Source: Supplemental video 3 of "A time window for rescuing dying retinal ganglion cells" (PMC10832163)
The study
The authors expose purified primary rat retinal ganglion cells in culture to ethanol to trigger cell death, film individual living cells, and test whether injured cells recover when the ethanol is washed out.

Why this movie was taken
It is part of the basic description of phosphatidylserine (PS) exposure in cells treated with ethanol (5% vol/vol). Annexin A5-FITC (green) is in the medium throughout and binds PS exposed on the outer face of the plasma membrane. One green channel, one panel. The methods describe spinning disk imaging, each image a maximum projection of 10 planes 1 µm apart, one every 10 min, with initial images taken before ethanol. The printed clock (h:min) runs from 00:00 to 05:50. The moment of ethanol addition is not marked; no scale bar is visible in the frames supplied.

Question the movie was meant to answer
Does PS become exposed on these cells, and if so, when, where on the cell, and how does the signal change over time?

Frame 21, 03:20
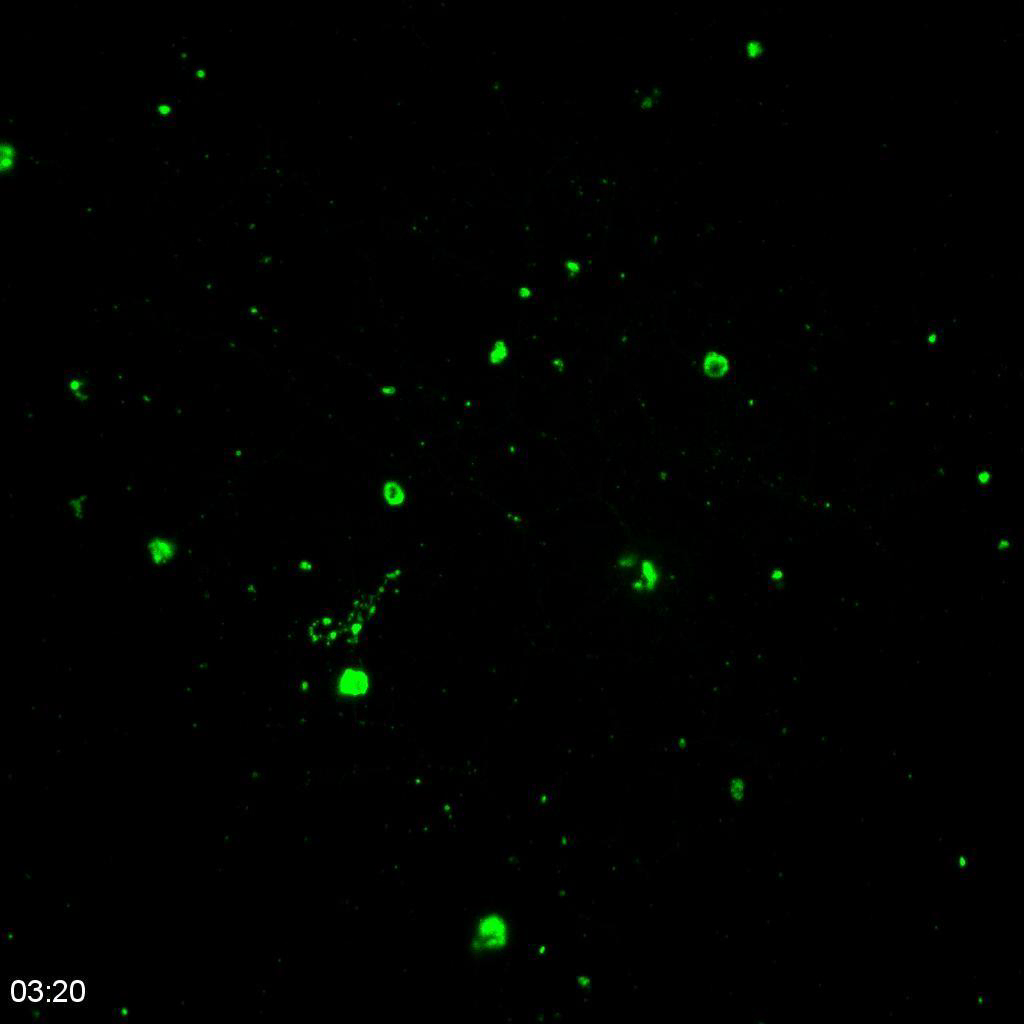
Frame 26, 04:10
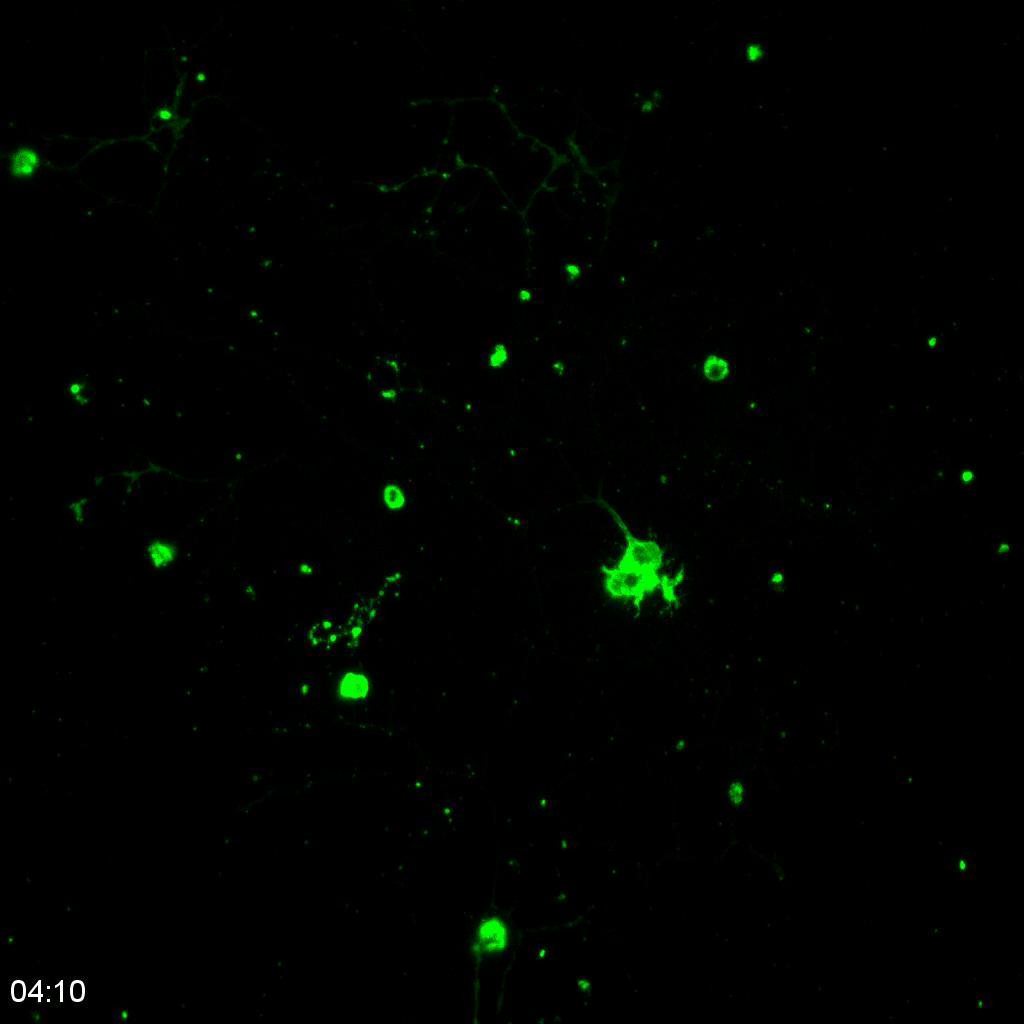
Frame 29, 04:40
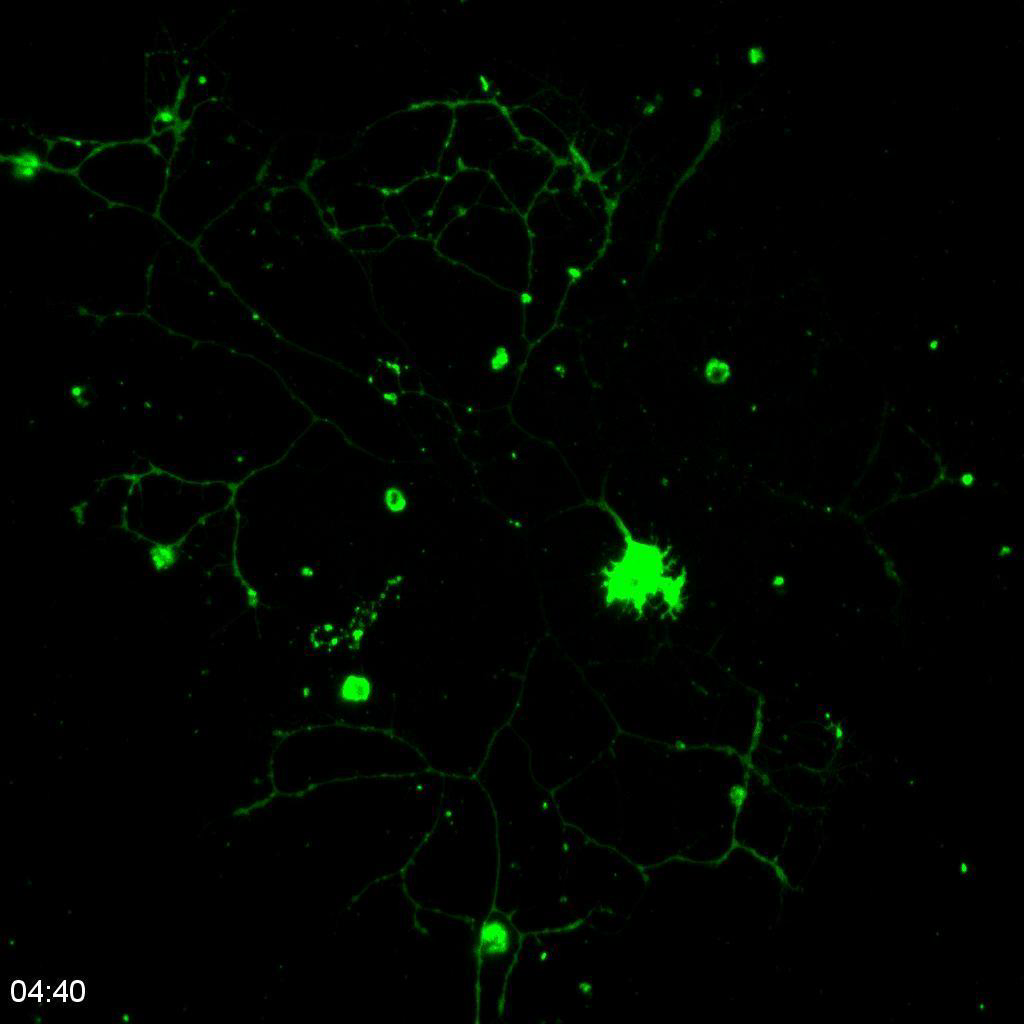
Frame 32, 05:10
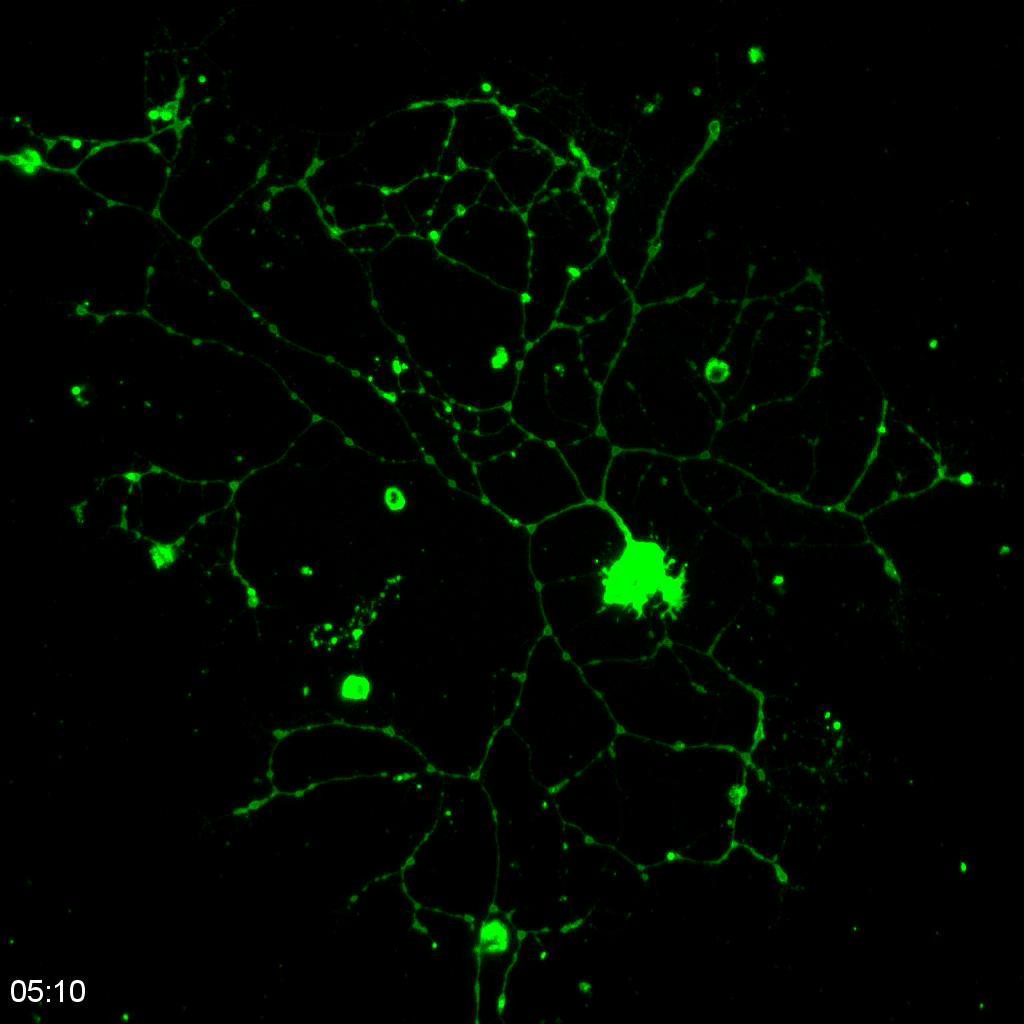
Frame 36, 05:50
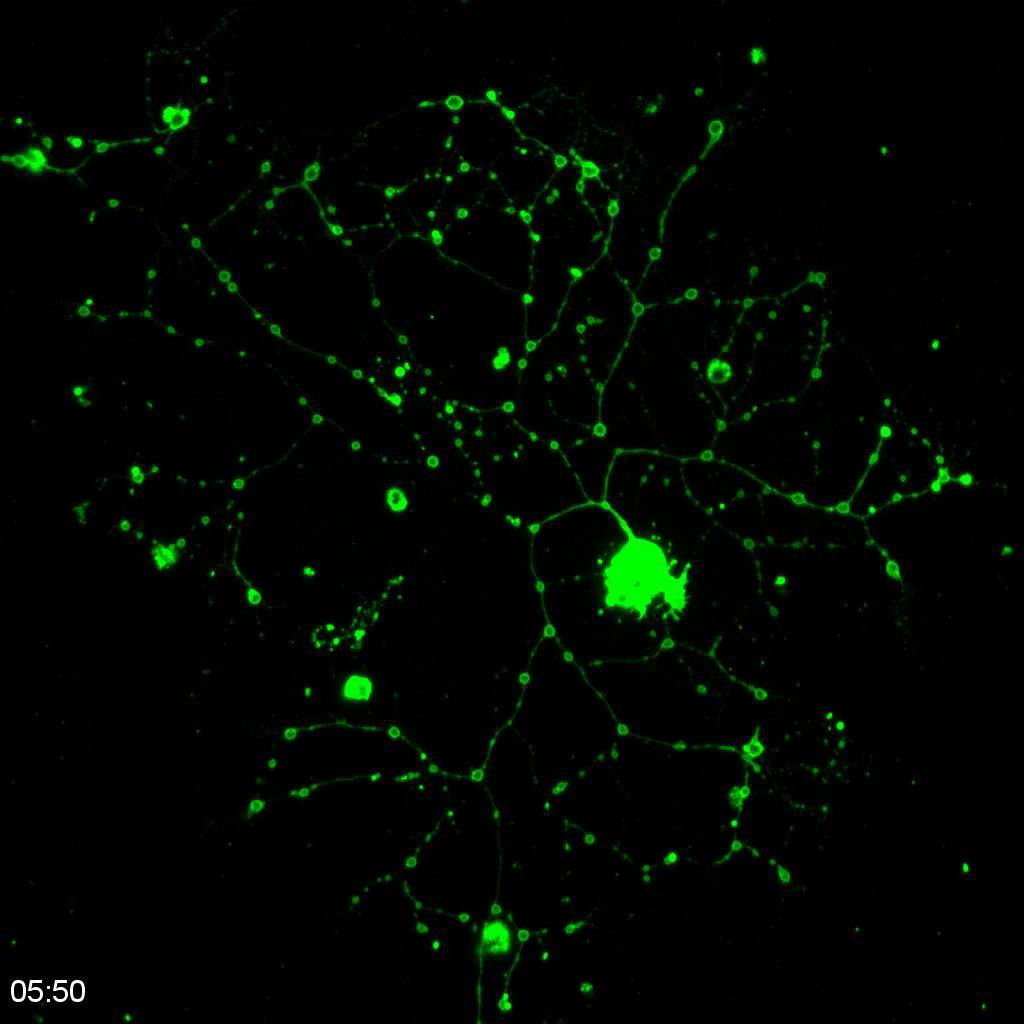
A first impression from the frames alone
Two separate starting regions of PS exposure, with the intervening trunk labelled last. Frames: the soma outline and upper branches appear together at 03:50, and labelled shafts then extend from the periphery toward the soma until the trunk joins at about 05:00. The notes report a 15 to 20 minute difference between segments of equal final brightness. Inference: far branches and soma may reach a failure threshold independently, perhaps through different ATP supply, calcium handling or surface-to-volume ratio, with the thick trunk better buffered. The order is inconsistent with a single wave starting at the soma.

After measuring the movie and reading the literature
Dying neuron exposes PS from both ends
In one dying retinal ganglion cell, which the paper shows as its example of a death signal starting at the cell body, one far set of branches lights up in the same frame as the cell body, other branches follow, and on most branches the signal creeps inward so that the stretch nearest the cell body's short stem lights last.

First the limits: this is one cell. Its dual start was not repeated in the other ethanol movie (0 of 1), there is no cell fill, and no calcium, ATP or caspase signal, so the cause is untested.

When a retinal ganglion cell dies in ethanol, phosphatidylserine (PS) flips outward and annexin glows. The first reader saw two starting regions, soma and distal branches, with the stretch between labelled last. The pixels show it. With previously bright pixels removed, soma and upper arbor both start in frame 24, about 440 px apart, with dark trunk between. Other distal regions follow at frames 25-29, all ahead of the trunk at 29-31. On 8 of 10 traced paths, which partly overlap, onset clearly runs from tip inward; one path shows no clear order and one is too short. On the far-left path the front moves inward at about 9 px/min, while the soma's own front stays at about 70-80 px for frames 27-29. Matched brightness and stable debris argue against calibre, gain and focus.

One measurement favours the paper: at half-maximum the soma is earliest on all ten paths. The soma therefore brightens fastest, and a lead below 10 minutes is possible. What is not seen is progression from the soma outward along the branches past the stem region.

The untreated movie shows nothing comparable. In the other ethanol movie neurites also label inward, but the central soma is last.

The source paper sorts cells into neurite-origin (78%) and soma-origin (22%) and uses this film as its soma example. Its 03:30 arrow marks bright material present from the first frame. Its later panels show branches labelled apart from the soma, without comment in the passages I read. The other figures opened do not address onset order.

The interpretation is partly supported. A single wave from the soma does not fit, provided the branches are this cell's. The averaged pre-exposure frames show a faint tree converging on the soma, which supports that without proving each tip. Independent triggering is inferred; graded thresholds under one cell-wide signal remain possible at 10 min sampling. Buffering by a thick trunk is not supported, as the thick stem lights early.

The nearest other work opened reports PS favouring soma and axon terminals in ganglion cells under ionophore. What is left as new is both origins, timed, in one neuron. A recount of the 66 cells, with a fill and 1-2 min sampling, would test it.

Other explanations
1. Cell-wide trigger with graded local thresholds, no true travelling front (about 18%). For: everything labels within about 70 min and the last gap fills within one or two frames. Against: stepwise inward movement over five frames on the far-left path. Untested at 10 min sampling; it would keep the seen order.
2. Some or most distal branches belong to other neurons (about 10%). For: no fill; top-left and bottom-edge processes touch other bright bodies; in Additional file 3 one looping neurite seems to link two cells. Against: faint pre-exposure tree converging on this soma.
3. The paper's soma-first reading (about 5% as a progression from the soma outward along the branches). For: the soma reaches half-maximum first on all ten paths, and the soma region brightens slightly from frame 21. Against: with previously bright pixels removed that early rise disappears (2.4-3.6 up to frame 23, then 11.9 at frame 24, strict mask), the upper arbor starts in that same frame, and branches beyond the stem label inward. A soma lead shorter than 10 min cannot be excluded.
4. Gain, focus, drift or calibre artefact (about 2%). Against: checks.

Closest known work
Nearest: PMC10832163 (opened, source). Same cell; soma origin and neurite origin given as two alternatives. Left as new: both in one cell, with the proximal branches last.
PMC8448818 (opened, passages): cultured RGCs with calcium ionophore; PS mainly at soma and axon terminals; cites the group's earlier PS wave running both ways from an axon injury. Same: soma plus ends. Differs: no timed convergence in the passages read.
PMC6214901 (opened, passages): DRG neurons; PS can be confined to treated distal axon, and axonal energy status regulates it; whole-culture treatment exposed PS from soma to axon tip. Differs: endpoints, compartment treatment.
PMC13392023 (opened, passages): NMDA-treated hippocampal dendrites; PS hotspots at branch points and spines. Differs: local hotspots, no tip-to-soma order in the passages read.
PMC8910107 (opened, passages): PC12 with ethanol, same group; PS on the cell body, no direction in the passages read.
PMC11686342 (not opened, abstract): mitochondrial fission wave from axon cut to soma.
The original axotomy PS-wave paper was not found by search.

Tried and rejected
Rejected: drift, gain, focus, calibre; pre-existing bright material as the cause of the soma onset, by removing those pixels; thick trunk as the buffered part. The onset measurement finds 9502 skeleton pixels here and 163 scattered ones with nonsensical times in the control.
Against my reading or weak: soma earliest at half-maximum on all ten paths; 'upperR' shows no clear order and 'bot' has too few bins; the far regions other than the upper arbor start 10-50 min after the soma; the dual start is not repeated in Additional file 3, where order is inward (right-hand path 19.9 at 800 px, 26.2 at the soma) but not monotonic beyond 900 px, and the 'left' and 'down' paths span under one frame apart from the soma end. Lower paths were routed through the soma's side rather than the stem, and the lower-right path's first bins include pre-existing bright material.
Not resolvable here: ownership of every branch, front against graded threshold.

